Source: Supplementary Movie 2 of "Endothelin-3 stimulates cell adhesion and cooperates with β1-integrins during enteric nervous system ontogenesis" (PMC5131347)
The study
The authors culture pieces of embryonic mouse midgut on extracellular matrix proteins and test what the secreted factor EDN3 does to the adhesion, shape and protrusions of enteric neural crest cells (ENCCs), which leave the explant together with mesenchymal cells.

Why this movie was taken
By caption and file order it is the control, paired with Movie 1 (EDN3 added); no label in the frames confirms the treatment. Explants from control embryos (in general Ht-PA::Cre; beta1 fl/+, E11.5 or E12.5) were kept overnight on fibronectin. The medium was then replaced with medium containing only the solvent, and filming began immediately. Single panel, phase contrast, 60x oil objective, one image every 20 s for 30 min; the printed clock runs from 00'00" to 30'00". The ENCC was identified beforehand by YFP, which is not shown here. No scale bar is visible.

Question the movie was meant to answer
How do the protrusions and outline of an ENCC behave during the 30 min after a change to solvent-only medium?

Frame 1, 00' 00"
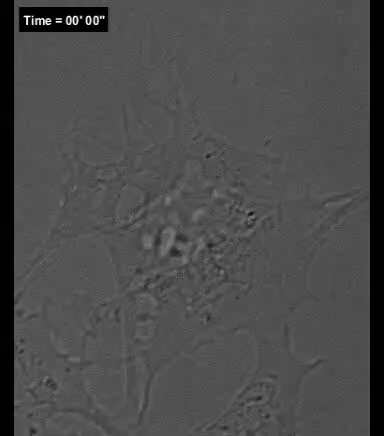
Enteric neural crest cells, the migratory precursors of the gut's neurons and glia, have crawled out of a midgut explant onto fibronectin alongside mesenchymal cells. In migrating cells generally, actin polymerization pushes out lamellipodia and filopodia, β1-integrins clutch the fibronectin beneath them, and actomyosin contraction pulls back whatever fails to hold. Neural crest cells also carry the EDN3 receptor, EDNRB, so the paper asks whether EDN3 shifts this balance of protrusion, adhesion and retraction. If this is the solvent control, as the caption order suggests, it shows the baseline without added ligand, plus any reaction to the medium change itself.

At the start, the cells are attached and well spread after their night on fibronectin. A central cell or small overlapping group holds a thick region packed with granules and vesicles, made visible by refractive index, while the surrounding cytoplasm thins into faint, flat sheets. Tapered processes reach outward to either side and below, and concave edges between them suggest margins under tension between anchored points. Neighbouring cells overlap or touch these extensions. Without the YFP image I cannot say with certainty which outline belongs to the ENCC, and one frame cannot tell which processes are advancing, stable or retracting.

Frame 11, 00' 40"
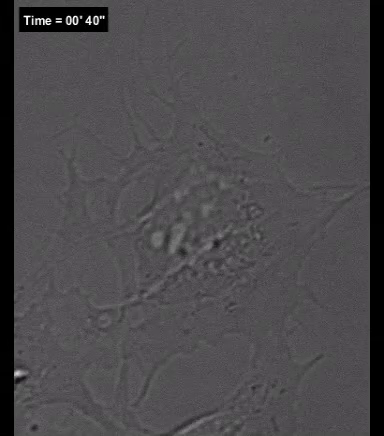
The cells mostly hold their margins over these first 40 seconds. The short spike below keeps its tip in place, so its adhesion to fibronectin is probably holding against tension. The right-hand process keeps its course, but it runs to the edge of the field, so the hold of its far end cannot be judged. Edges of spreading fibroblasts advance at roughly 0.5 to 6 µm per minute (PMC4167701), so only small changes are expected yet.

Inside the central cell, the granules beside the clear central area are rearranged at each time point, consistent with motor-driven transport of organelles, though changing focus prevents following individual ones. The pale bodies in that clear area are probably nucleoli, which refines my earlier description of the whole centre as granules and vesicles. The two largest shift away from the left margin by about a tenth of the nucleus's length, while those nearest the right-hand process hardly move, so the nucleus may be turning or deforming.

A border beneath the probable nucleus changes from broken to one long, continuous line. It could be a fold or an overlapping cell edge straightening under tension, but focus shifts at the same time, so I would not call this, or the fading left process, contraction or retraction.

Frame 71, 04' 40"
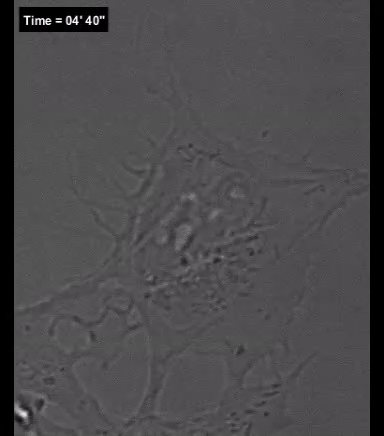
The cell group is pulling in its margin on the left while its right side stays in place, so its outline is remodelling. The left border draws inward step by step over these four minutes. The rounded spaces between it and the probable nucleus narrow and are nearly gone by 04'40", leaving thin, branched strands pointing outward. These are probably retraction fibres, still held to fibronectin as actomyosin contraction withdraws the cytoplasm. The nucleoli shift a little further from this margin before 01'20" and then hardly move, so most of the retraction is local, although an overlapping neighbour could own this edge.

At the lower left, cytoplasmic bridges and scalloped edges frame rounded gaps that were already there at the start, and these change in opposite ways. A large space beside the cell body is crossed and filled by granular cytoplasm, the gap below it grows, and the one beneath the body shrinks. Thin cytoplasm is therefore both spreading and withdrawing between adhesions. The right-hand process persists and the spike below it keeps its reach, suggesting firmer adhesion there.

The line beneath the nucleus broke up again by 01'20", so it was probably a focus effect. If this is the control, such retraction needs no added EDN3, though the medium change could contribute.

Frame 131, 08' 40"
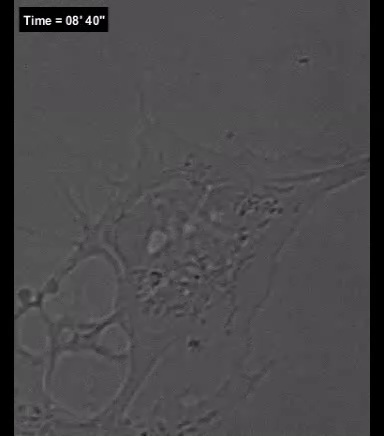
The network of thin cytoplasm at the lower left is being rearranged around a new gap. A rounded space appears between the cell body and the outer left margin by 05'00" and widens until 08'40", when only narrow, partly beaded bridges remain around it, while the older gap beneath the body narrows and is nearly closed by 07'20". Actomyosin tension probably draws cytoplasm into cables between surviving adhesions on one side as sheets spread on the other. Overlapping neighbours may supply some cables.

The upper margin protrudes at the same time. Spikes rise beside the right-hand process from 07'20", and at 08'20" a thick refractile ruffle stands there, gone by 08'40", as when actin polymerisation lifts an edge that has not adhered. On the upper left, the retraction fibres straighten and converge on a shared corner, as expected for tethers under tension; their fading at 08'40" may be focus.

The field drifts strongly, carrying particles on the open substrate with the cells. Beyond that drift, the nucleoli move a little toward the right-hand process, by roughly a tenth of the nucleus's length. The process persists, and the lower spike stays attached. Granules keep regrouping, with a cluster beside the probable nucleus toward the process, consistent with organelle transport.

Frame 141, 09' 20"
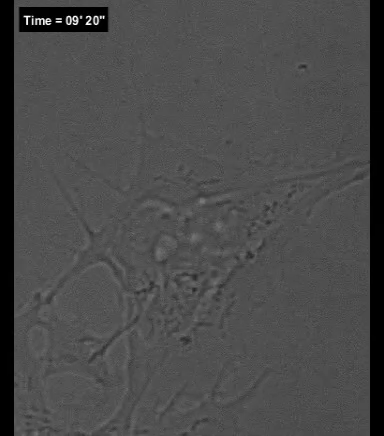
The central cell is shifting its contents toward the right-hand process. Between 08'40" and 09'20" the nucleoli step that way by about a tenth of the nucleus's length while a substrate particle barely moves. The granule cluster beside the nucleus advances with them and, by 09'20", is strung out along the base of the process. Motor-driven transport or cytoplasm drawn forward by actomyosin tension could carry it.

A long, faint edge that ran from the process down toward the lower spike at 08'40" fades at 09'00" and can no longer be followed by 09'20". Thin cytoplasm may have drawn in there, but a small focus shift could hide a sheet this thin, so I would not call it a collapse. Slender fibres remain below, and the spike stays attached.

The upper left tethers are clear again and meet at a sharp corner, so they had not released when they faded. At the lower left, a bridge now appears as a thin, straight strand reaching into the granular cytoplasm, perhaps a cable under load or an overlapping neighbour's process.

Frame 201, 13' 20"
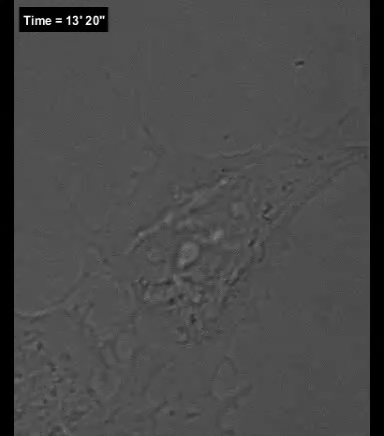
The central cell keeps moving toward the right-hand process. Its probable nucleus, tracked by the nucleoli, shifts that way, with one backward step near 11'20", while particles on the open substrate drift slightly in the opposite direction. Added to its smaller earlier steps, it now lies about two-thirds of its own length from where it started, relative to the substrate; field drift had hidden much of this. The upper left border swings into a diagonal line aimed at the process. Actomyosin contraction is probably hauling the rear inward against firmer adhesions on that side.

Along the process's upper flank, short spikes and a thin, scalloped edge appear between 10'00" and 12'00", consistent with filopodia and a lamella built by actin polymerisation. Granules are inside the process by 09'40", but some later lie closer to the nucleus again. The lower right edge, visible again by 10'20", lies nearer the nucleus than at 08'40", so that flank has drawn in. The lower spike's tip slides toward the cells below.

At the lower left, the gap is first pinched by a moving bridge, then the bridge disappears by 12'00" and two gaps become one, while granular cytoplasm, probably a neighbour's, spreads below. The faded outlines at 13'20" may reflect focus.

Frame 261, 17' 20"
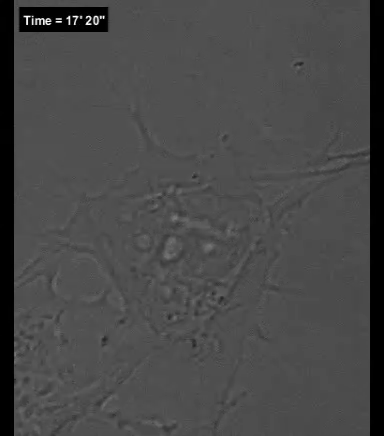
The lower-left gap closes and a new one opens nearer the upper margin, while the central cell body turns. By 14'00" the old space is reduced to a narrow slot; its last remnant shrinks and is lost by 16'40", as granular cytoplasm, probably a neighbour's, extends toward it. At 16'20" a separate small gap appears beside the nucleus, and it widens by 17'20". Sheet spreading or contractile rims could close one opening as tension parts another.

The nucleus slips back to the left, mostly between 14'00" and 15'40", while the open-substrate particle stays put, but it keeps most of the ground it gained. The nucleoli also turn clockwise as a set by roughly 25 to 30 degrees, supporting one rigid nucleus. The upper border swings from diagonal to nearly horizontal over the same minutes, suggesting that shifting actomyosin and microtubule forces reorient the cell body.

A thin, looped fold bulges from the upper left margin at 15'20". By 17'20" angular cytoplasm with tapered corners lies beyond it, probably new lamella, though a neighbour could own part. The right-hand process narrows to a taut, paired strand. Short spikes project from the lower right flank, well above the original spike, perhaps filopodia or retraction fibres. Granules regroup below the nucleus, leaving the process largely clear.

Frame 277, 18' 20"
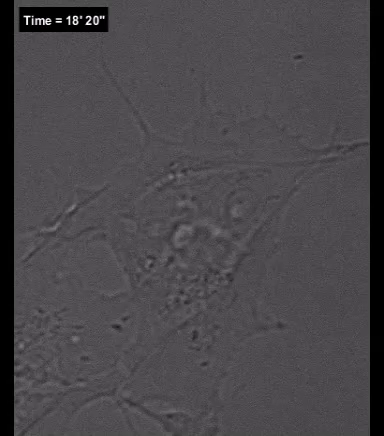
The central cell is pushing its upper lamella forward between the upper left tether and the right-hand process. Over the last 40 seconds the scalloped, concave border already there flattens, fine spikes rise from it, and by 18'20" a faint sheet bulges beyond its former line. Actin polymerisation probably drives both filopodia and lamella, though focus may exaggerate the speed.

The upper left margin does the opposite. Its angular cytoplasm becomes a thick, curved refractile ribbon at 18'00", then a straight diagonal strand by 18'20". This suggests that the new lamella failed to hold, ruffled or folded up, and was drawn into a tether between remaining adhesions. Below it, the gap that opened at 16'20" widens further and becomes angular, while a small one beside it disappears, consistent with further cable rearrangement.

The nucleoli edge back toward the right-hand process beyond the field drift, and the body's borders again converge on its base. The cell's bias toward the process therefore fluctuates without being lost, with local protrusion and retraction proceeding together. On the lower right flank one of the new spikes lengthens and darkens.

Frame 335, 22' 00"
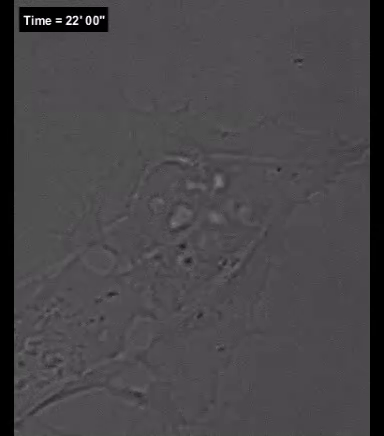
The cytoplasm is closing the second gap, the one that opened at 16'20". It goes from angular at 18'20" to rounded by 19'00", then shrinks steadily to a small oval at 22'00". Lamellipodial spreading or contractile actin around the rim could do this. A granular cell body, probably a neighbour's, is meanwhile extending from the lower left toward the central cell. Beyond the gap, thin spiky cytoplasm replaces the taut upper left strand.

The upper lamella advances in shifting places. Its middle bulges farthest at about 18'40", throws up folded ruffles at 19'00" to 19'20", and then falls back, while the part beside the right-hand process moves outward and, by 21'40", so does the part toward the upper left. The nucleus follows only slightly: its nucleoli edge toward that margin by about a tenth of its length and turn clockwise again.

On the lower right, the spike that formed around 17'20" withdraws to a blunt corner by 20'40", suggesting its adhesion released. The original spike, lower down, had faded from view by about 19'00", as the field's lower edge filled with other strands. The upper left tether shortens from 20'40" and then is lost as the sheet spreads across its base, though the final fading may be focus.

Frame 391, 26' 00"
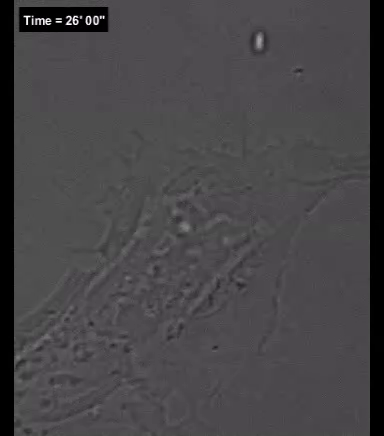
The cells seal the remaining gap and a neighbour comes up against the central cell, while the nucleus slips back. The oval gap collapses to a sliver by 22'40" and is gone by about 24'00", leaving a seam that fades, consistent with its rims spreading or overlapping. Over the same minutes a granular cell body, probably a neighbour's, fills the lower left, and its long, straight borders run up alongside the central cell. Its spreading may have helped close the gap.

Along the lower right flank, fine spikes give way to a thick curved ribbon at 24'40", probably a lifted ruffle. By 25'20" a concave edge spans from the right-hand process toward the base, and it is long and sharp at 26'00", slightly farther out than at 23'00". Actin polymerisation has probably extended this thin sheet between adhesions, though focus may exaggerate its speed. The upper lamella does the opposite: its scalloped, spiky margin draws back from its farthest reach of about 22'00" toward a straighter line.

The nucleoli slip back from the right-hand process between 22'40" and 24'00", mainly sideways along the cell's long axis, while the substrate particle barely moves. By 26'00", a focus change brings granules into view over the nucleus, so its final position is uncertain.

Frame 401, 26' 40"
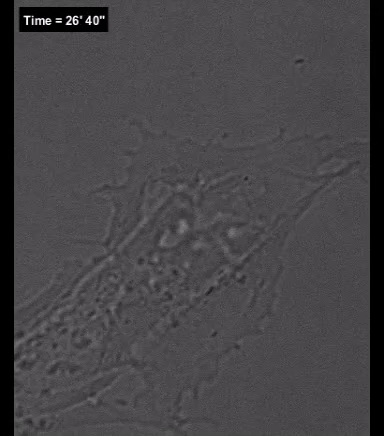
The lower right lamella is ruffling rather than settling. At 26'20" a thick, curved refractile ribbon lies across it, the second there in two minutes. By 26'40" it has gone, and a ragged, spiky margin follows almost the same line. Actin-driven protrusion probably lifted an edge that was poorly attached and then folded back or flattened, leaving filopodia or short retraction fibres. The smooth concave edge seen at 26'00" has broken up, so that sheet was not yet firmly anchored.

The upper lamella behaves differently: allowing for field drift, its scalloped outline and left tether keep their places, so its adhesions probably hold. It looks sharper mainly because focus improved.

Between the two sheets, the cell body's borders draw into straighter diagonals converging on the right-hand process, consistent with actomyosin tension along that axis. A narrow slit opens near the process base. The pale bodies, probably nucleoli, are visible again, with granules concentrated behind them, but show no clear advance.

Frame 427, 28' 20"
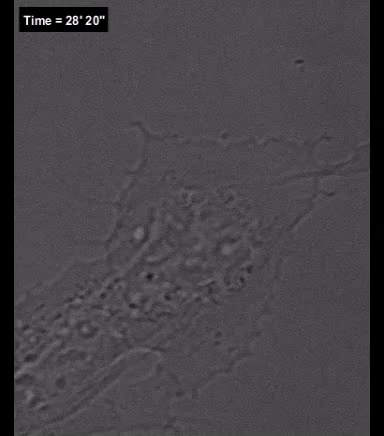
The cell group is consolidating its thin sheets into smoother margins stretched between anchors. On the upper left, the jutting spikes shorten by 27'20", and by 28'20" the edge sweeps almost unbroken from the upper tip to the left tether corner. Actomyosin tension has probably pulled in the protrusions between the adhesions that held.

On the lower right flank, another thick ruffle rises at 27'20" and is largely gone by 27'40", but the ragged margin beyond keeps nearly the same line and now connects up to the process. That sheet therefore grips better than I suggested, with ruffling superimposed on it.

The straight diagonals converging on the process fade from 27'40". Most of the pale bodies, probably nucleoli, slip a little away from the upper lamella while the substrate particle barely moves. This suggests that tension along that axis has eased, although focus changes too. The brightest body behaves differently: it leaves the others from 27'20" and by 28'20" lies about half a nuclear length to the left, so it is probably a vesicle rather than a nucleolus. The process base now divides into diverging strands. Below the body, a straight border bends into a blunt loop, perhaps a fold or a neighbour's edge.

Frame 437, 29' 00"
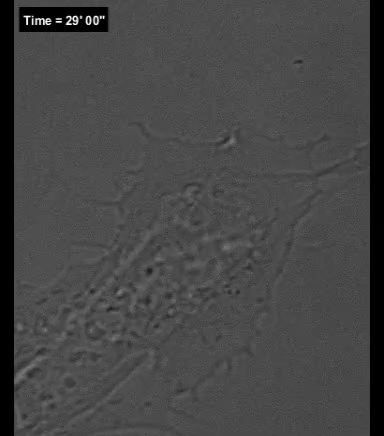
The central cell lifts a small ruffle on the upper lamella while its margin on the right-hand side tightens between anchors. The upper edge, an even scalloped line at 28'20", becomes indistinct in its middle at 28'40", and by 29'00" a compact refractile knot stands there while both ends keep their places. Actin polymerisation probably lifted a weakly attached stretch of membrane, leaving the adhesions on either side holding.

Below the right-hand process, the beaded border sharpens into a smooth, continuous edge, as expected for an actomyosin cable under load, though focus may add to it. Along the upper left, fine fibres project beyond a margin that has hardly moved. Faint traces lay there at 28'20", so the edge I called smooth probably kept fibres on fibronectin.

The blunt loop below the body narrows to a point, perhaps a neighbour's edge closing. The probable nucleoli and substrate particle stay put. Diagonals towards the process reappear at 28'40" and soften again, so their earlier fading was weak evidence for eased tension.

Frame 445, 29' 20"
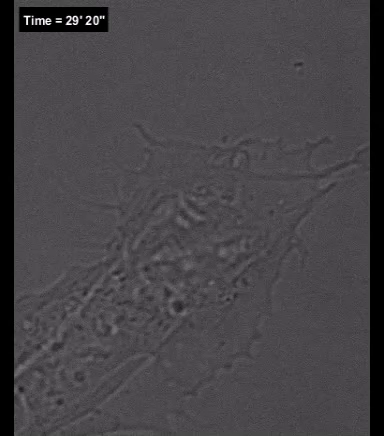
The central cell is folding its small ruffle back from the leading edge while the upper lamella holds its ground. The refractile knot is gone by 29'20"; an even, scalloped margin runs where it stood, and looped folds now lie just inside it. The lifted membrane has probably been swept rearward over the lamella by actin retrograde flow, as in many spreading cells, rather than dragging the edge back. This supports firm adhesions on either side.

Below the right-hand process, the smooth border breaks into a kinked edge with a forked spike. The cable-like tension I inferred there was therefore brief or local, and new filopodia or retraction fibres may be forming. The lower right sheet keeps its line.

Curved folds and a dark, round vesicle become distinct in the cell body, but focus changed too, so I cannot say they are new. The pale bodies, probably nucleoli, move no more than the field drift: protrusions keep remodelling without carrying the nucleus.

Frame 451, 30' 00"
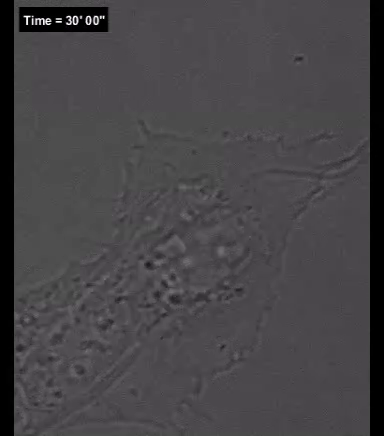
The central cell ends the half hour still remodelling its edges, with no sustained growth of a lamella. Below the right-hand process, the forked spike is gone by 29'40", and by 30'00" a smoother margin runs from the process into the lower right sheet. Thin lamella has probably filled between the spikes, or tension has drawn them in. The upper lamella moves only with the field drift, and the loops inside it vanish by 29'40", as expected if the folded membrane flattened or was taken back in. The nucleus makes no further advance, yet it ends roughly half to two-thirds of its length from where it began, most of that gained in the first 13 minutes.

Granules show clearly in a row beneath the nucleus, though focus contributes. Left-hand fibres fade in the smoother last image and may still be attached. The loop below the body is blunt again at 29'40", so its earlier closing was probably a focus effect.

If this is the control, solvent-only medium permits continual protrusion and retraction and a modest shift of the cell body. Gut mesenchyme makes its own EDN3 (PMC12876838), so the explant may not be free of it; only comparison with added EDN3 can show what the extra ligand does.

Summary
Migrating cells couple actin-driven protrusion, integrin adhesion and actomyosin contraction; this cell group cycles through protrusion and retraction while its body shifts modestly. From 00'40" to 04'40" the left margin withdrew, leaving probable retraction fibres. At the lower left, where gaps already existed, a new gap opened from 05'00", was largest at about 12'00" and closed between 13'20" and 16'40"; a second opened nearby at 16'20" and was sealed by about 24'00", as a granular cell body, probably a neighbour's, came up from the lower left.

The probable nucleus moved about two-thirds of its length toward the right-hand process by 13'20", partly hidden by field drift. It then turned clockwise by 17'20" and moved back and forth by smaller amounts.

The upper margin ruffled at 08'20", advanced beside the process by 12'00", fell back by 15'00", bulged again from 17'40" to about 22'00", and settled on a steady line by 26'00". The lower right margin drew in between 08'40" and 13'20" and spread again by 26'00". The right-hand process persisted, although its far end lies outside the field. Two lower spikes, one original and one formed near 17'20", and the upper left tether were lost. Molecular forces are inferred, not seen.

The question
The movie answers largely yes for this one cell group. The outline remodels continually: tapered and perforated early (00'00", 09'20"), more continuous late (28'20", 30'00"). Spikes and ruffles last from 20 s to a few minutes (08'20"; 26'20"; 29'00"), and no lamella grows steadily: the upper one advances and retreats by up to about a quarter of a nuclear length, then holds. This agrees with the authors' caption, which reports no sustained lamellipodial growth in control medium. The cell body nevertheless moved.

Several limits remain. The ENCC cannot be separated with certainty from overlapping neighbours without YFP, focus changes mimic thin sheets appearing or vanishing, and no scale bar allows speeds. There is no recording before the change, and this is one field. Gut mesenchyme makes EDN3 itself (PMC12876838), so a solvent control may still contain some.

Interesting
1. Margins on different sides advance and retreat out of step (upper margin out by 12'00" and again from 17'40"; lower right drawn in by 13'20", out by 26'00"). Local Rac and Rho cycles could do this, or calcium transients, which in other ENCCs can detach lamellipodia abruptly (PMC12876838). Fairly sure of the cycles, unsure of cause. Test: calcium and Rho reporters, filmed before and after the change with an undisturbed group.

2. The cytoplasm opens and closes two gaps in succession (05'00" to 16'40"; 16'20" to 24'00"). They could be tunnels through one cell, as in endothelial cells, where an actomyosin cable surrounds the opening (PMC5490010), or spaces between neighbours; the neighbour's arrival during the second closure favours a share for neighbours. Fairly sure of both cycles, unsure of ownership. Test: membrane and LifeAct reporters in mosaic-labelled cells, with myosin or Arp2/3 inhibitors.

3. The probable nucleus travels toward one process, then turns and shuttles. Opposing pulls from several anchors, or dynein on microtubules, as in confined C6 glioma cells (PMC3972233), could do this. Moderately sure, because nucleoli are inferred (one pale body later moved independently) and focus varies. Test: histone reporter with substrate beads, traction microscopy, and dynein or myosin inhibition.

